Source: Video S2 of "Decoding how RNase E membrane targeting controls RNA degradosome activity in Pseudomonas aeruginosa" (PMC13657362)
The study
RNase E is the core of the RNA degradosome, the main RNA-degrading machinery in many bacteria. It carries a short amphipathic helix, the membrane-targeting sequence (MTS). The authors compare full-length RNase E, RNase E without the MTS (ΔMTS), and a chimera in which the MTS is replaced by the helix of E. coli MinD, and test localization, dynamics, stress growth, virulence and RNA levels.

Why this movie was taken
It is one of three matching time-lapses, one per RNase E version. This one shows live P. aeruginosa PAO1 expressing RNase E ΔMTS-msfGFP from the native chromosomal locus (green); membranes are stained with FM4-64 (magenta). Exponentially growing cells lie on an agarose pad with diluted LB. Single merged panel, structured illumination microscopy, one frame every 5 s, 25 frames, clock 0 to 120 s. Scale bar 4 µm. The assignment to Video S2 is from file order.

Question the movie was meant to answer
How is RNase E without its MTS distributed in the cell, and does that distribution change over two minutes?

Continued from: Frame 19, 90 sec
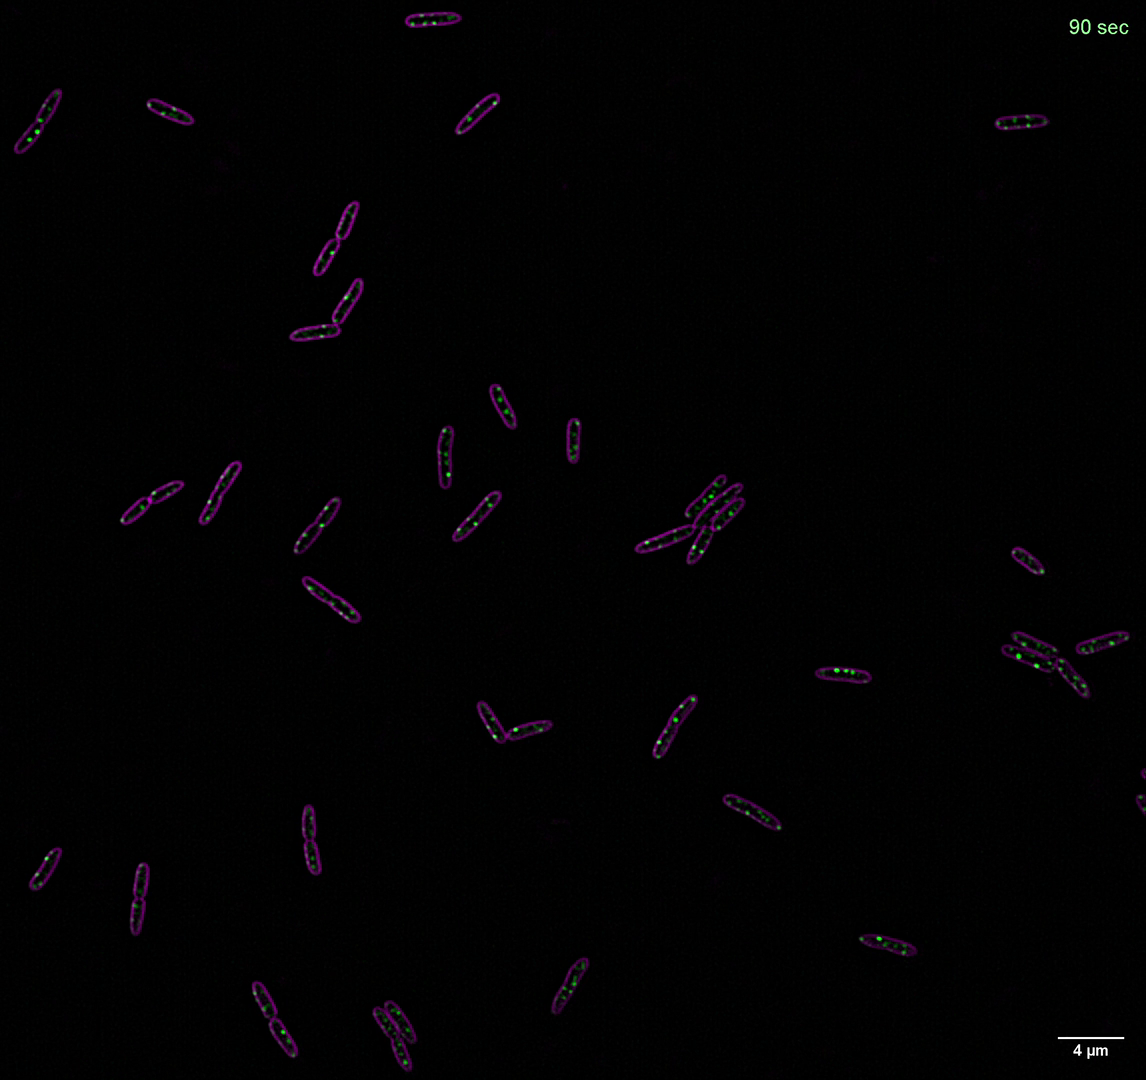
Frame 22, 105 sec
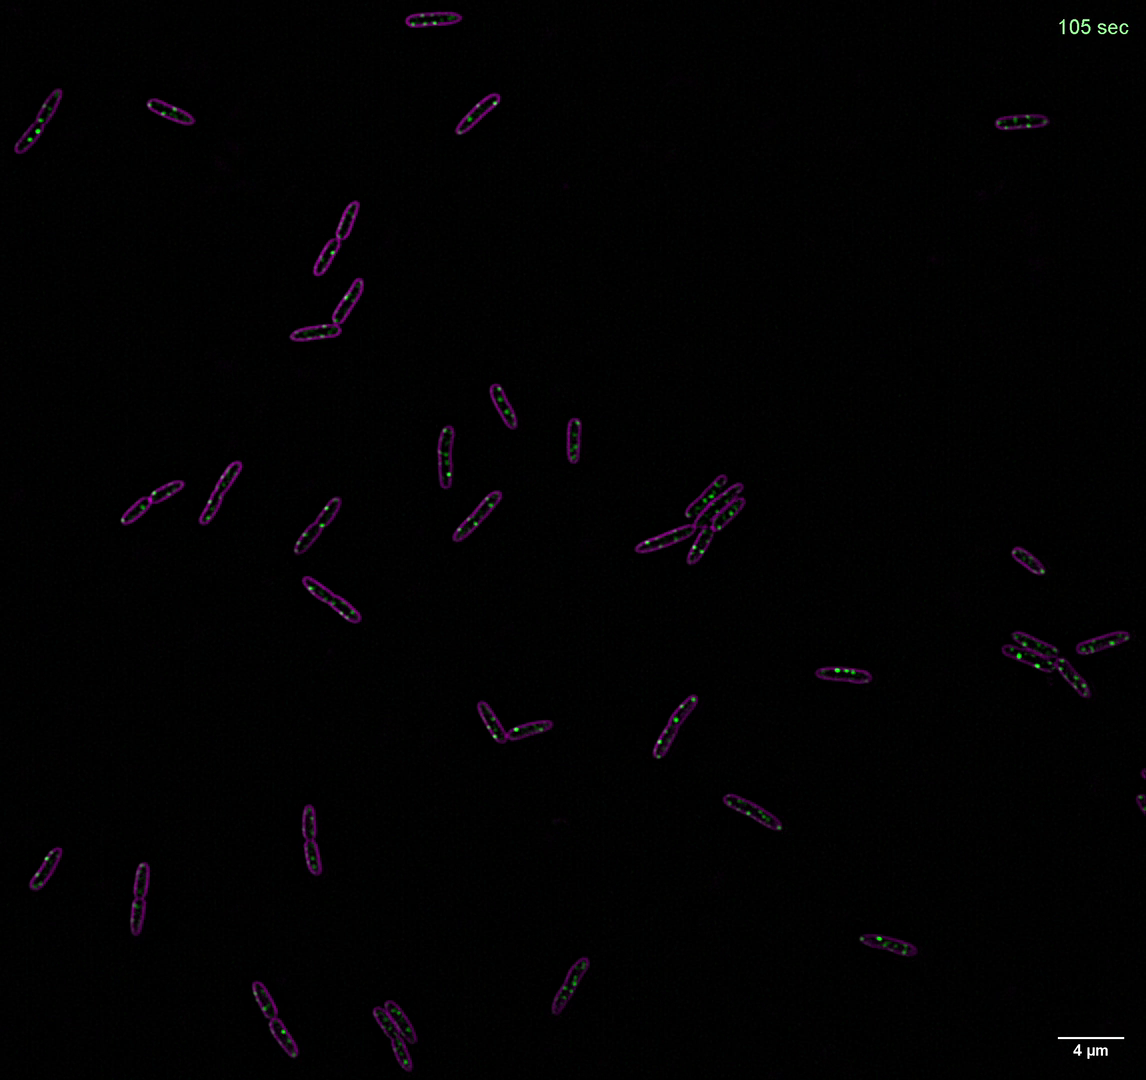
The RNase E ΔMTS foci again keep their arrangement, now for 105 s. The row of bright foci in the isolated rod between the two groups of touching cells and the strong focus in the elongated rod beside it stay in place. At 100 s, foci all over the field change brightness at once, some dimming and others brightening within the same cell, and most of this reverses 5 s later. A brief focus shift probably causes it, rather than RNase E leaving and returning, which would suggest that foci in one cell lie at different depths.

The stillness differs from E. coli, where full-length RNase E forms short-lived, RNA-dependent foci on the membrane (PMC8546579), and where RNase E lacking the helix is diffuse in the cytoplasm (PMC4372235). The P. aeruginosa protein therefore probably has a stronger tendency to self-associate or to bind RNA and partners.

Slow foci also matter for inheritance. Constricted cells hold foci in both halves, so if the foci stay this still through division, each daughter would receive those already on its side. Division itself takes longer than this movie, so that is a guess.

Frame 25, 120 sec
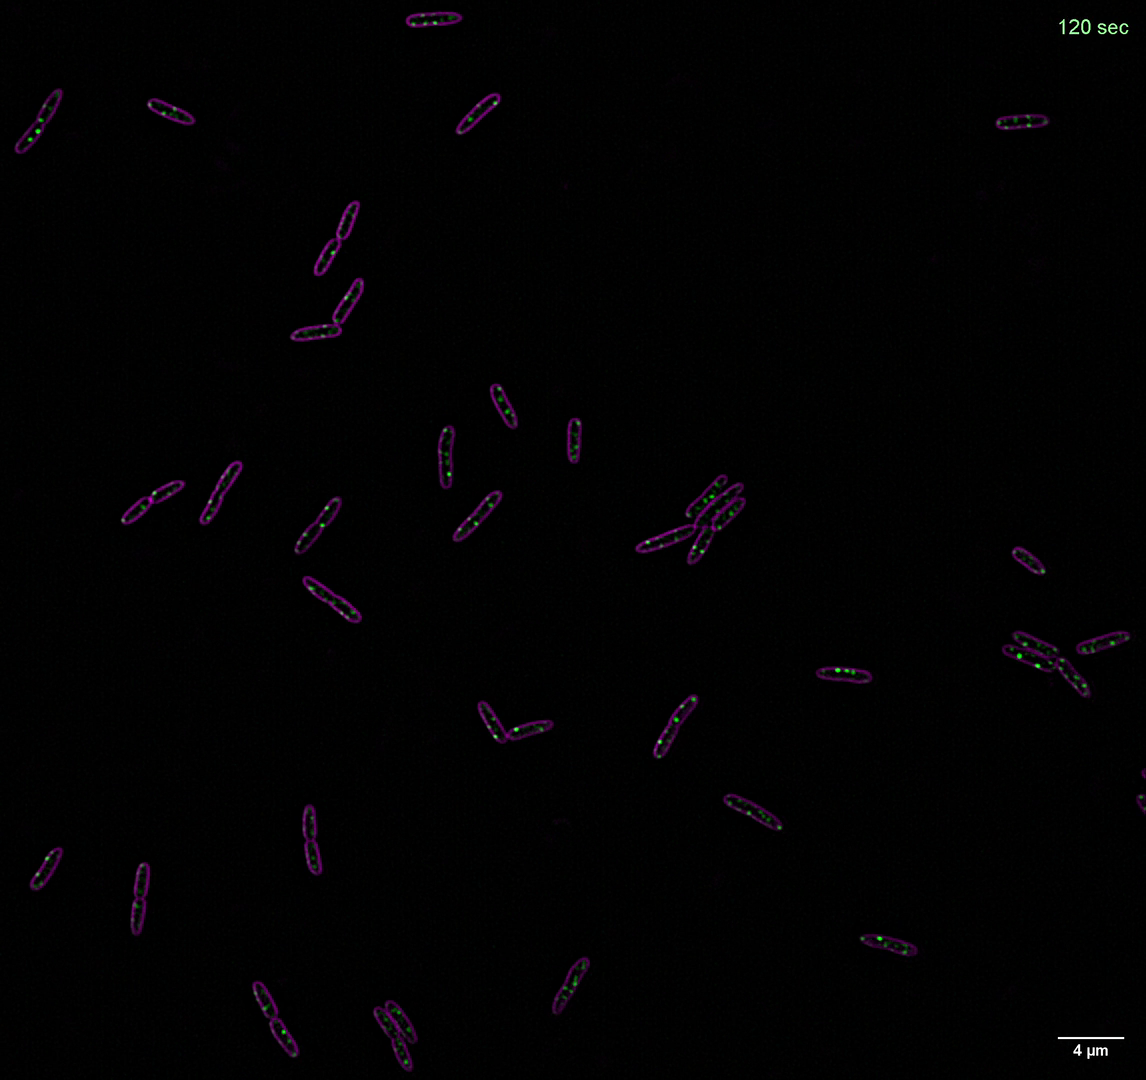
RNase E ΔMTS ends the movie much as it began, concentrated in several foci per cell that hold their places for the full 120 s, typically ending about 40 nm from where they started. In this last interval the row in the isolated rod and the bright focus at the constriction of the dividing rod left of the central group stay put. Foci have faded to about two thirds of their starting brightness at the median, probably mostly by bleaching, and I found no new bright focus. On this timescale, then, the answer is a clustered distribution that fades but does not visibly rearrange.

Other work in P. aeruginosa links RNase E clustering to short C-terminal motifs that bind RNA (PMC11964227). Those remain here, so they probably sustain the foci. In E. coli, losing the anchor lets RNase E attack transcripts still being made, which the membrane normally limits (PMC12594526). Interior foci would make that possible here, but without RNA or DNA labels it remains a guess.

In the matching movies, full-length RNase E and the MinD-helix chimera both keep their foci close to the envelope and change pattern within 5 to 15 s. A membrane helix, native or borrowed, therefore goes with peripheral and mobile or short-lived foci, and its loss with still ones.

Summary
RNase E cuts mRNA and scaffolds the degradosome. Its MTS normally binds it to the inner membrane; here that helix is deleted. At 0 s, RNase E ΔMTS already forms about five foci of unequal brightness per cell over a weak background. About a third lie well inside the FM4-64 outline, the others near poles or close to the envelope.

From 0 to 120 s, the bright foci keep their places, ending typically about 40 nm from where they began. I saw no clear fusion, splitting, passage between cell halves or new bright focus. The foci fade together, to about two thirds of their starting brightness at the median, which bleaching probably explains. At 100 s many change brightness for one frame and then largely recover, probably a focus shift.

In the matching movies, full-length RNase E and the MinD-helix chimera keep their foci near the envelope and rearrange within 5 to 15 s. Stillness therefore goes with loss of the helix, and a general effect of the pad or illumination is an unlikely sole cause. Other work links P. aeruginosa RNase E clustering to C-terminal RNA-binding motifs (PMC11964227); these remain and probably sustain the foci. Crowding, the nucleoid or bound RNA probably slows them. Stable foci may still exchange molecules, and the movie shows neither RNA cleavage nor cell growth.

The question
RNase E ΔMTS is clustered, with foci both in the interior and near the periphery, and this arrangement does not visibly change over two minutes. The frames at 0, 30, 60, 90 and 120 s show it, most clearly in the isolated rod between the two touching groups and the elongated rod nearby. For bright foci, the movie answers clearly: about 90% remain within 0.12 µm of their place at 120 s, against about 30% for full-length RNase E, where chance alone gives about 15%. For the whole protein pool the answer is partial: weak foci and diffuse protein are hard to follow, depth is unresolved, and 5 s sampling misses faster motion. It cannot show molecular exchange or how the helix keeps foci mobile or short-lived.

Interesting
1. ΔMTS foci have moved inward but are not random. About 37% lie more than 0.12 µm inside the FM4-64 outline, against about 13% for full-length RNase E and 54% expected for random positions in the flat view. Partners or nucleoid exclusion might keep the rest near the envelope. Confidence in the inward shift is moderate to high, in any attachment low. Three-dimensional imaging with a DNA label would test this.

2. All bright foci followed to the end fade, but unequally, most of them keeping roughly half to four fifths of their signal. The isolated rod's row only seems constant, because its brightest focus is near the display limit; another of its foci loses about a third. The one-frame change at 100 s shows that focus alone can alter brightness strongly, so exchange need not be involved. Confidence in the fading is high, in exchange low. Z-stacks and bleaching recovery, with and without rifampicin to deplete RNA, would help separate these.

3. Neighbouring cells differ in focus brightness throughout. This could reflect expression, RNA supply or cell-cycle stage, or simply focal depth. Confidence in the difference is high, in any cause low. Total fluorescence per cell against cell length, plus an RNA label, would test it.

